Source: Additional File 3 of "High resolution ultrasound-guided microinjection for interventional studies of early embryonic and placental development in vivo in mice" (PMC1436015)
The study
The authors use ultrasound to guide a glass micropipette into chosen regions of mouse concepti at E6.5-E7.5, and test targeting accuracy and embryo survival.

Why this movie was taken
It demonstrates one microinjection aimed at the amniotic cavity at E7.5 (frame label "Amniotic Cavity"). The mother is an isoflurane-anaesthetised CD-1 mouse; a short uterine segment is exteriorized into a PBS-filled dish, beside a silicone uterine stabilizer. The bevelled pipette (outer diameter about 50-80 µm) delivers 13.8 nL of a suspension of 3 µm fluorescent polystyrene beads in saline at 23 nL/s. Single-panel greyscale 40 MHz ultrasound: bright means echogenic, dark means echolucent; fluorescence is not imaged. Amniotic and exocoelomic cavities can be discerned at this stage. Resolution about 50 µm; smallest scale divisions 100 µm, depth in mm at right. 34 frames/s; 134 frames, about 4 s (counter 131 to 264 of 300).

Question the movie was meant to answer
Where does the pipette tip go relative to the conceptus, and what, if anything, changes in the targeted region during the procedure?

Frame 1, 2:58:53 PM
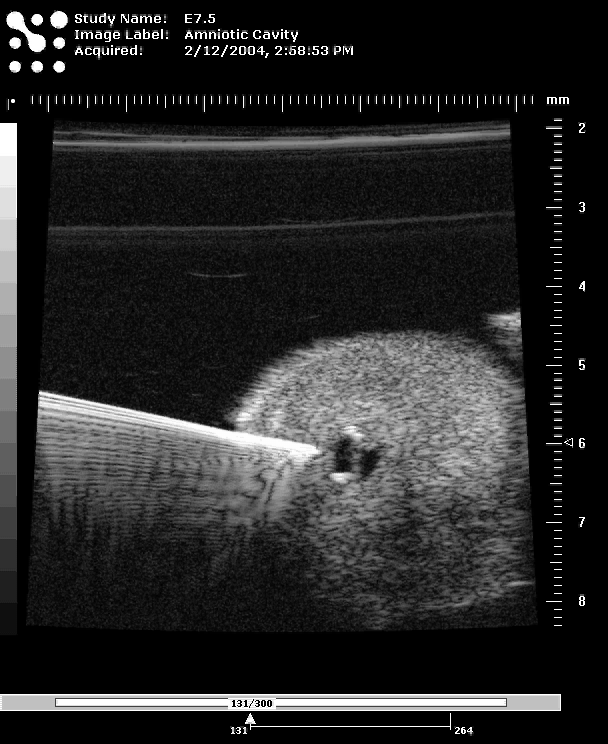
The system is a gastrulating E7.5 mouse conceptus, still embedded in maternal decidua. The epiblast and its derivatives enclose the amniotic cavity, which the thin amnion separates from the exocoelomic cavity, lined by extraembryonic mesoderm. Before a chorioallantoic placenta exists, the decidua surrounds and supports the embryo, and exchange runs largely through the yolk sac layers. The experiment probes whether a pipette can cross the maternal tissue and deliver beads into just one of these compartments.

Here the dense, cellular uterine wall and decidua scatter sound as a speckled dome, while the conceptus shows itself by two echolucent, fluid-filled spaces split by a band of tissue. Bright caps above and below probably mark tissue-fluid interfaces facing the beam. The label suggests that the nearer space, about 0.2 by 0.45 mm, is the amniotic cavity, but this frame alone cannot prove it or resolve the amnion.

The pipette has already crossed about 1 mm of maternal tissue, and its tip appears to lie roughly 0.2 mm short of the nearer cavity. Both cavities remain open and dark, with no echogenic material inside, so delivery has not visibly begun. If the cavity is roughly ellipsoidal, it holds perhaps 10 nL, so a 13.8 nL dose would be a substantial load. Echoes beneath the shaft hide the tissue there.

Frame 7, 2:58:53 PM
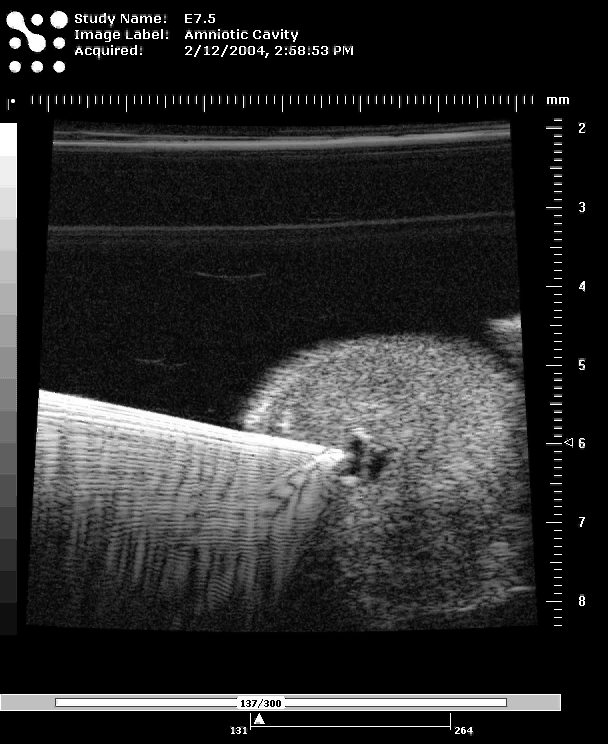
The maternal tissue and conceptus are now yielding to the pipette. Over about 0.18 s the tip advances roughly 0.3 mm, while the near uterine edge and both embryonic cavities shift about 0.1-0.15 mm the same way. The soft decidua therefore carries the embryo along as a unit, but the tip moves faster and closes the gap, until it appears to abut the near wall of the nearer cavity.

That cavity becomes smaller and less regular, and the band between the two spaces is harder to trace. Probably the push dents the thin epiblast-derived wall and its outer layers, displacing fluid or deforming the cavity before the bevel cuts through. A slight shift of the embryo relative to the imaging plane could also explain the change, as could echo spreading from the tip.

Neither wall puncture nor bead delivery is demonstrated: no echogenic material fills the dark spaces, and they do not swell.

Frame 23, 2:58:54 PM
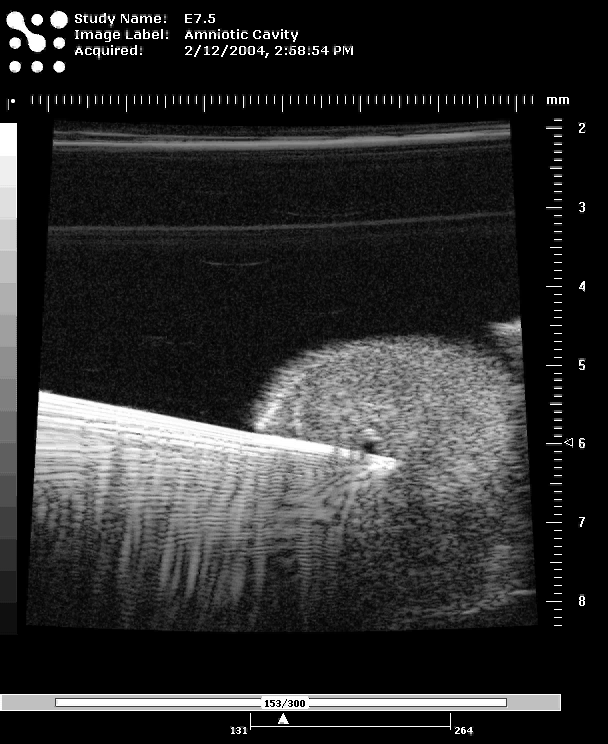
The pipette now drives through the conceptus faster than the surrounding tissue can follow. Over about 0.47 s the tip moves roughly 0.7 mm, first hesitating at the near wall and then advancing over the last quarter second, while the near uterine edge yields only about 0.15 mm. The tip therefore slides about 0.5 mm relative to the tissue, so the decidua no longer carries the embryo along with it.

The two fluid spaces disappear in order along its path: the nearer one shrinks first, then the farther one narrows as the tip reaches it and is gone when the tip passes its line. The tip ends about 0.1 mm beyond the farther space's last visible margin, so it has probably overshot both compartments. The band between them may have been pierced, or only pushed ahead and flattened.

Only a dark pocket about 0.1-0.15 mm across persists, above the shaft beside the bright cap, probably a remnant of the nearer space. Compression, displaced fluid, shaft echoes or slippage out of plane could hide the rest. No deposit can be told apart from the pipette and nothing swells, so delivery is not demonstrated.

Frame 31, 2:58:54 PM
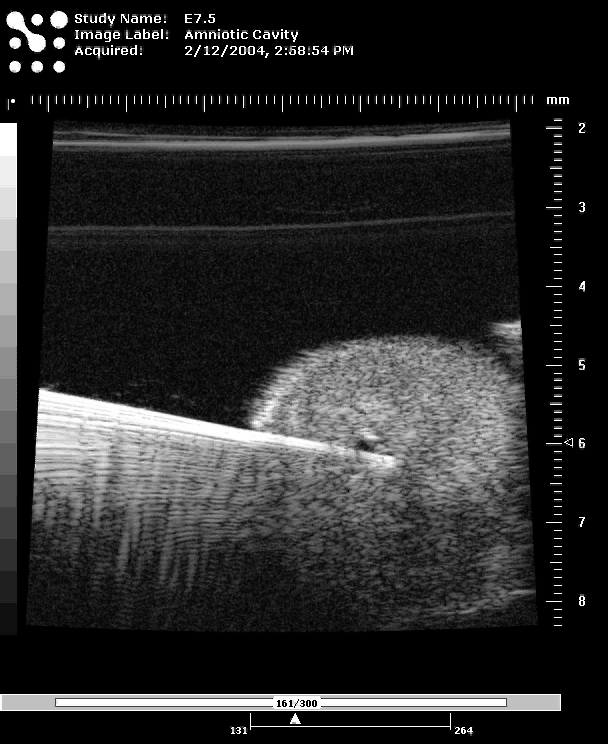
The conceptus and decidua now hold nearly still around a parked pipette. Over about 0.24 s the tip stays within roughly 0.05 mm of its position, and the uterine edge and dark pocket drift back by no more than about that much. This could be slight elastic recoil of the soft decidua once the thrust ends, but it lies at the resolution limit.

Reverberation beneath the distal shaft fades, probably because the shaft's angle or alignment to the beam changes slightly, and it uncovers continuous tissue-like speckle below the tip. A large, open cavity hidden there now seems less likely, which favours compression of the fluid space or its loss from the imaging plane.

The remaining pocket still lies behind the tip, and it neither swells nor visibly fills. At 23 nL/s this interval could deliver about 5.5 nL, equivalent to a sphere 0.22 mm across. No such deposit is evident, so injection has probably not begun, although echogenic beads could blend with the speckle.

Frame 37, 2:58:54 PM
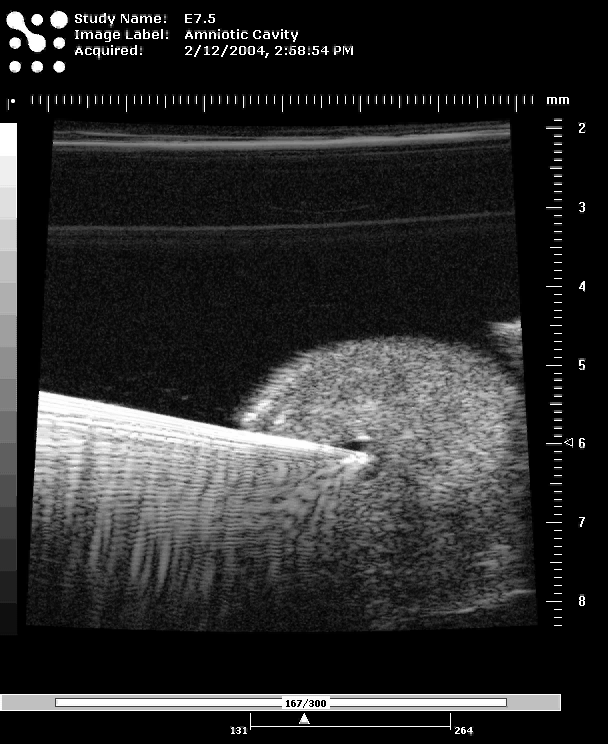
The operator is probably drawing the pipette back from its overshoot, and the compressed decidua relaxes with it. Over about 0.18 s the tip retreats roughly 0.3 mm, mostly in the middle of the interval, while the near uterine edge springs back about 0.15 mm and the dark pocket less than 0.1 mm. The tip therefore slides back about 0.2 mm relative to the conceptus, which supports the earlier overshoot reading. The edge's return suggests that the soft maternal tissue stored part of the thrust elastically.

The tip now lies at the lower, far margin of the pocket, probably a remnant of the targeted fluid space, but whether the bevel opens into it is unresolved. The pocket stays dark and barely changes in size, so the cavity has neither refilled nor visibly received beads. The tip echo broadens and brightens, but reverberation also returns beneath the shaft, so altered alignment to the beam explains this at least as well as a bead deposit.

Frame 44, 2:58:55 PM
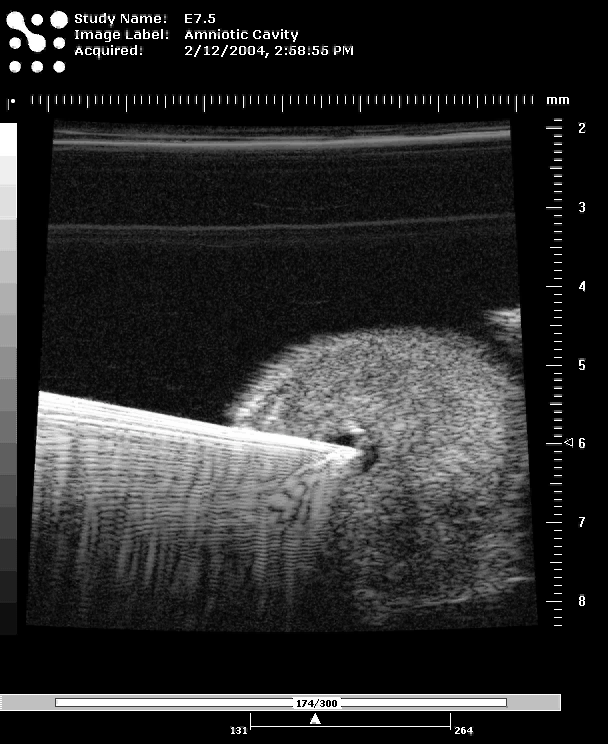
The conceptus is reopening around the tip as thrust is released. Over about 0.2 s an echolucent crescent emerges just beyond and below the tip, faint at first and then clear, reaching roughly 0.1-0.15 by 0.3 mm, while the earlier pocket persists above the shaft. The crescent lies at the same distance and direction from the bright upper cap as the farther space did before penetration, so it is most likely that space returning rather than new fluid. The tip has therefore probably come back to the nearer side of it, between the two spaces or within the nearer one. This favours temporary compression over lasting collapse.

The tip retreats about 0.15 mm, but the uterine edge follows by nearly as much. The dome and the neighbouring bright structure rise about 0.1-0.15 mm, mostly late, so the whole segment is moving, perhaps by elastic rebound or maternal breathing. That could also bring a different slice of the conceptus into view.

Injected fluid could contribute, since this interval could deliver about 5 nL at the stated rate. However, both spaces are dark, with no echogenic bead cloud, so delivery is not evident.

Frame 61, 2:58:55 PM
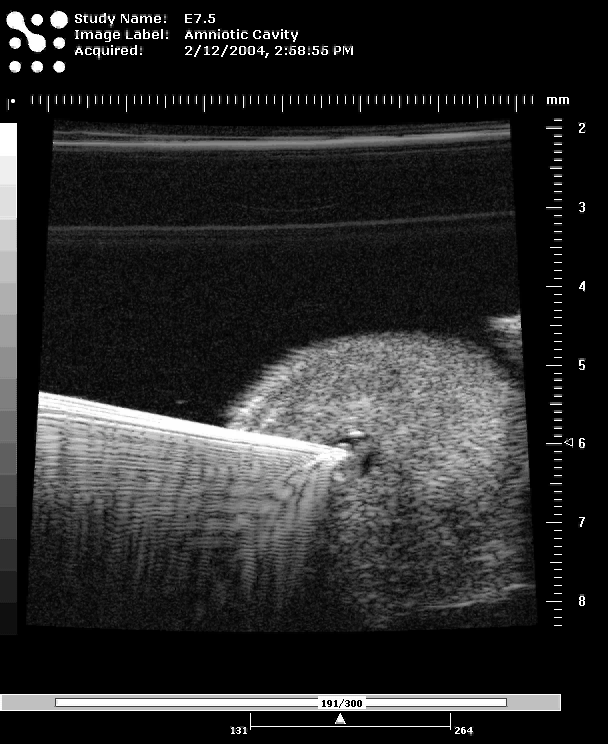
Echogenic material probably enters the conceptus at the very end of this interval, after the uterine segment has completed a brief bob. Over 0.5 s the dome rises about another 0.1 mm, then sinks back by 0.15-0.2 mm within roughly a quarter second and settles. An uninjected E7.5 conceptus in the authors' companion clip makes the same short lift and return, so a maternal breath fits better than elastic rebound.

The tip retreats about 0.15 mm, mostly early, then parks. The farther space, seen as the crescent beyond the tip, fades during the bob and then re-forms and stays distinct, so it has not collapsed. The pocket above the shaft stays dark until the last frame step (about 0.03 s), when a bright echo about 0.2 by 0.08 mm appears in it, directly above the bevel. Neither the tip nor the surrounding decidua moves in that step. Shaft reverberation had started to weaken just before, but the change is confined to this one spot.

Ejection of beads or a small bubble from the bevel would produce this, although a flap of embryonic wall springing into the plane is possible. A second echo below the tip lies where the original lower cap should be.

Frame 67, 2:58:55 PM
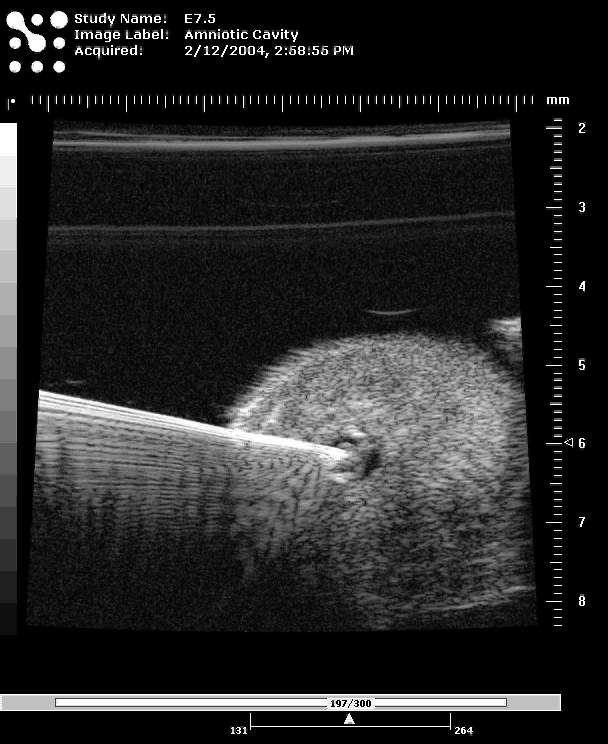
The new echogenic material stays inside the conceptus, and the region between the bevel and the farther space turns greyer. Over about 0.18 s the bright echo above the bevel persists, so the pocket there does not reopen but remains a thin dark arc over grey material. The grey region in front of the tip first looks darker and then brightens by nearly a fifth, approaching the echo level of the decidua. Shaft reverberation falls meanwhile, and would be expected to darken this region rather than brighten it, so incoming beads are a reasonable explanation.

The farther space stays dark, broadening to roughly 0.2 by 0.3 mm before narrowing slightly. It moves about 0.05 mm from the tip, but the decidua drifts by part of that, so a push by injected fluid is not established. The tip and uterine edge hold within about 0.05 mm. About 4 nL could enter in this time at the stated rate.

The bright echo just below the tip matches the original lower interface cap in its position relative to the upper cap. It is therefore probably embryonic or decidual boundary re-emerging from the shaft's reverberation, not beads. Delivery is now probable, but embryonic wall displaced into the plane could look similar.

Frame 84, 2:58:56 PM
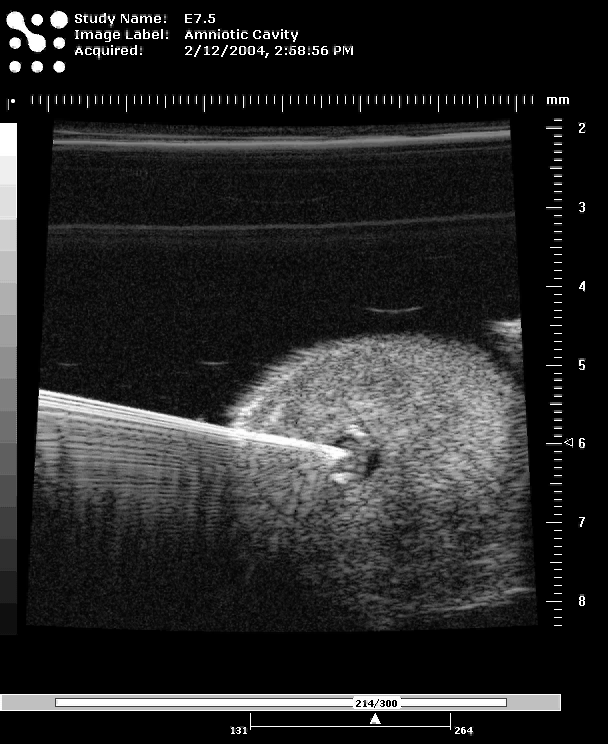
The conceptus and decidua hold nearly still around the parked pipette for about 0.5 s, with the tip, dome and near uterine edge all staying within about 0.05 mm. No second bob occurs, so this interval adds nothing on breathing.

The material above the bevel stays in place but its echo fades steadily by about a quarter, while the grey region between bevel and farther space holds the level it reached earlier. A compact bolus spreading or leaving the plane could do this. The speckle in that region is about as steady from frame to frame as in the decidua, so no streaming of beads is visible. The farther space flickers with shaft reverberation but neither widens nor narrows overall.

About 11.5 nL could enter in this interval. Since the abrupt first echo, enough time has passed for the whole 13.8 nL dose, which needs 0.6 s. Yet neither the cavity nor the decidua visibly swells further. Leakage along the track, displaced embryonic fluid or spread out of plane could hide inflow. The lower interface cap stands out more clearly as reverberation falls. Delivery is probable, but its amount cannot be judged.

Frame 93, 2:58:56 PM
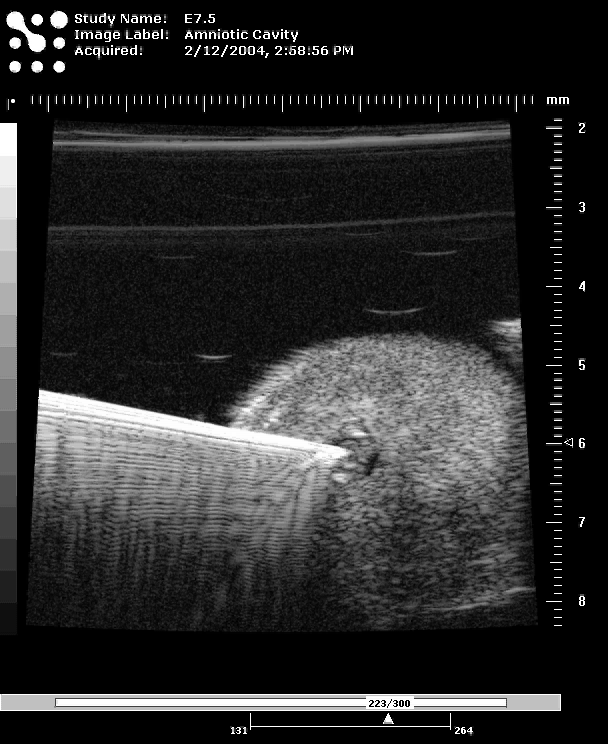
The conceptus and decidua remain essentially still around the parked pipette for about 0.26 s, with the tip, dome and near uterine edge within about 0.05 mm. Grey material still lies between the bevel and the farther space and beneath a thin dark arc above the shaft, so what appeared there has stayed in the conceptus and has neither cleared nor grown.

The dark crescent of the farther space stays distinct until the last frame step, then looks smaller and greyer as reverberation from the shaft surges. Altered alignment to the beam explains that better than filling with beads or collapse.

A full 13.8 nL dose needs only 0.6 s, and both the parked time and the time since the abrupt echo now exceed that. Injection is therefore probably over, although no signal in the image marks its start or end. Neither the decidua nor the space between the interface caps visibly swells, so some fluid may have escaped along the track or spread out of plane. Beads still cannot be separated from embryonic wall by echo alone.

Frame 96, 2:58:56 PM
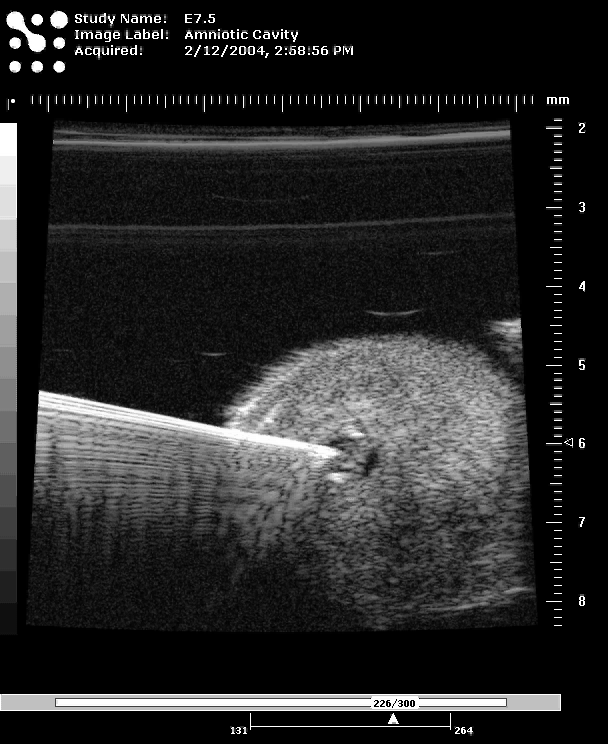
The conceptus and decidua may be starting to relax as the pipette eases back, though the movement is close to the resolution limit. Over about 0.09 s the tip echo retreats roughly 0.1 mm, mostly at the end, and the near uterine edge follows by about 0.05 mm. The maternal tissue therefore seems to move partly with the shaft rather than letting it slide freely. A shrinking tip echo could account for part of the apparent retreat.

The farther space, still a dark crescent, barely moves and does not clearly enlarge. It sharpens when reverberation falls, dulls when reverberation surges and sharpens again, which strengthens the view that beam alignment, not bead filling or collapse, caused its recent fading. The grey material in front of the bevel does not withdraw with the tip, so it belongs to the conceptus rather than to the pipette echo. The lower interface cap shifts back by only about 0.05 mm. Nothing new enters that can be seen.

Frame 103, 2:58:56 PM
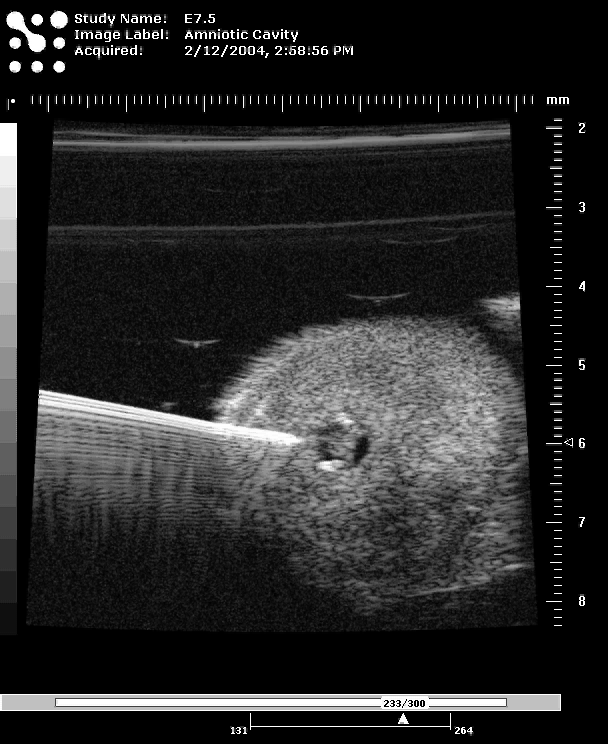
The conceptus releases the pipette and keeps grey material where the tip had been. Over about 0.21 s the tip withdraws steadily by 0.45-0.5 mm, while the embryonic fluid moves by only about 0.2 mm. The tip therefore slips back about 0.3 mm through the tissue and now appears to lie in decidua just short of the conceptus.

A thin dark rim reappears on the near side of the grey core, and the farther space stays as dark as at the start. The nearer compartment is therefore not simply collapsed: with the original band it now spans about 0.45 mm, against about 0.34 mm before entry, and its centre is almost as echogenic as decidua. The band alone was only about 0.1 mm wide, so it cannot account for the whole core. Retained beads fit best, but displaced embryonic wall is possible, and release from the pipette could explain part of the widening.

The bright echo below stays with the conceptus, confirming it as the lower interface cap. The dome and the neighbouring bright structure rise about 0.25 mm, mostly late. This second lift, about 1.7 s after the first, strengthens maternal breathing, though withdrawal may contribute.

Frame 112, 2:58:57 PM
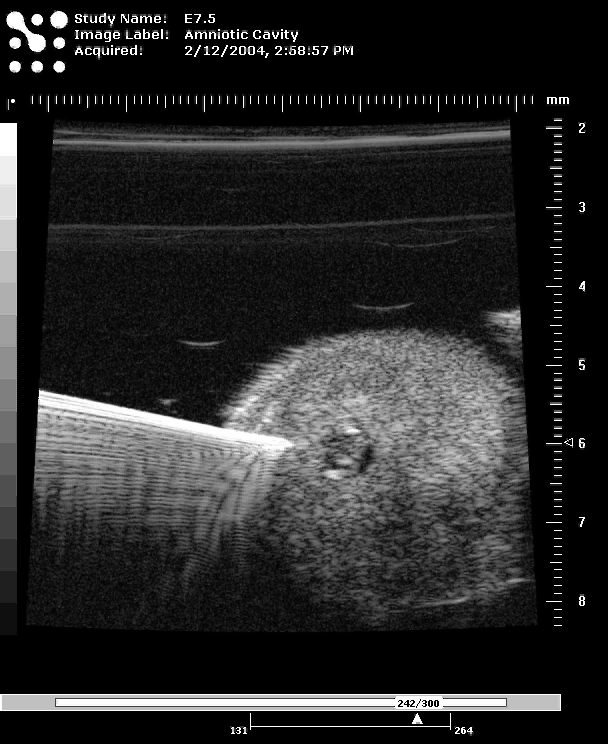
The uterine segment sinks back after its second lift and carries the conceptus away from a nearly parked pipette. Over about 0.26 s the tip withdraws by about 0.1 mm, mostly early. The dome then drops 0.15-0.2 mm, and the conceptus sinks with it and shifts slightly away from the shaft. Repetition of the earlier rise-and-fall strengthens maternal breathing, and the same lift occurs in the authors' uninjected clip, where there is no shaft to release. The tip now lies in decidua, roughly 0.3-0.4 mm short of the fluid space.

Grey material stays inside the conceptus without the tip, surrounded by a partial dark rim, so it cannot be only a pipette echo. Retained beads are the likeliest source, but displaced embryonic wall would look similar. The farther space stays wide and dark through the descent and loses contrast only in the last frame step, when shaft reverberation rises. That brief loss points to beam alignment rather than to tissue sliding out of the plane, collapse or filling. Delivery is probable but not proven.

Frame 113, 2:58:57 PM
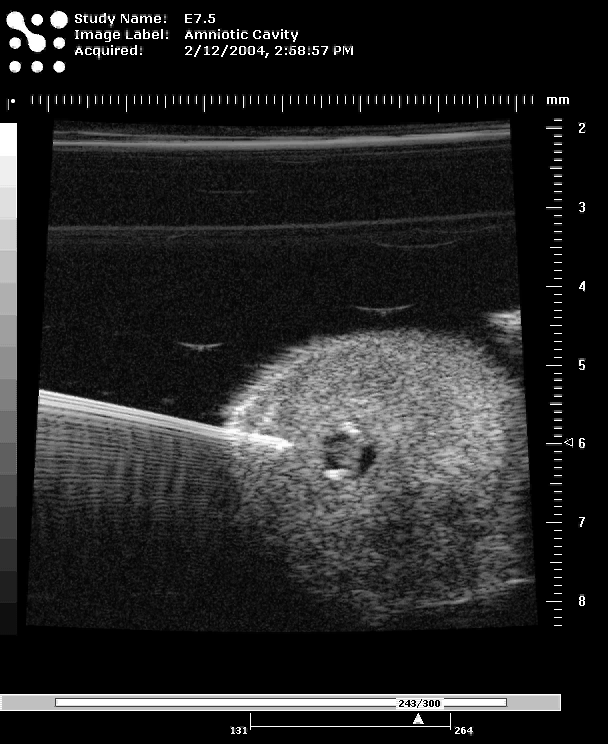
The conceptus and decidua do not visibly move over this single frame step of about 0.03 s: the tip, dome, uterine edge and both bright interface caps all hold their positions. Yet the fluid around the grey core darkens and sharpens abruptly, both in the farther space and in the rim nearer the pipette, just as the shaft's reverberation collapses.

Real refilling is unlikely to be this fast, and the tip still sits in decidua roughly 0.4 mm short of the fluid, so inflow from the bevel is not a good explanation. Altered beam alignment probably unmasks fluid that was already there.

The grey core, about 0.2 mm across or slightly more, survives with reverberation low, which strengthens the case for real material inside the conceptus. It is wider than the original band, which leaves retained beads and displaced embryonic wall as the main candidates; delivery is probable but unproven.

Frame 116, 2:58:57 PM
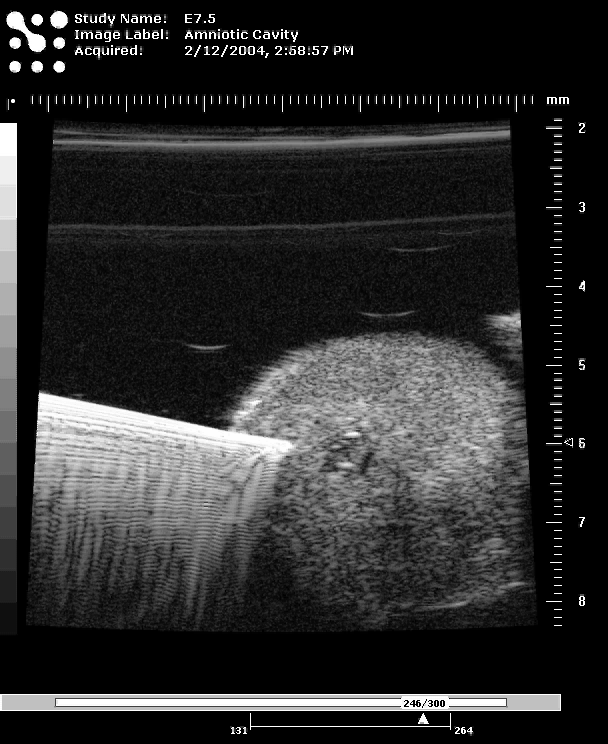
The conceptus shows no convincing physiological change over this roughly 0.09 s. The tip stays parked in decidua about 0.4 mm short of the embryonic fluid, and the dome and near uterine edge shift by less than about 0.1 mm.

The fluid around the grey core stays recognisable at first, then turns grey in the final frame step (about 0.03 s), leaving only small dark slivers. Collapse or bead filling is an unlikely cause: the tip is outside the conceptus, nothing moves inward, and the bright lower interface dims too, whereas added beads should add echoes rather than remove one. Faint echoes in the surrounding bath also shift slightly as shaft reverberation surges, so a small change in imaging plane or beam alignment fits better.

The core contrasts less with its surroundings in that last frame, but only because the fluid around it has lost contrast; its place between the slivers is unchanged. This says little about what the core is made of, and delivery remains unproven.

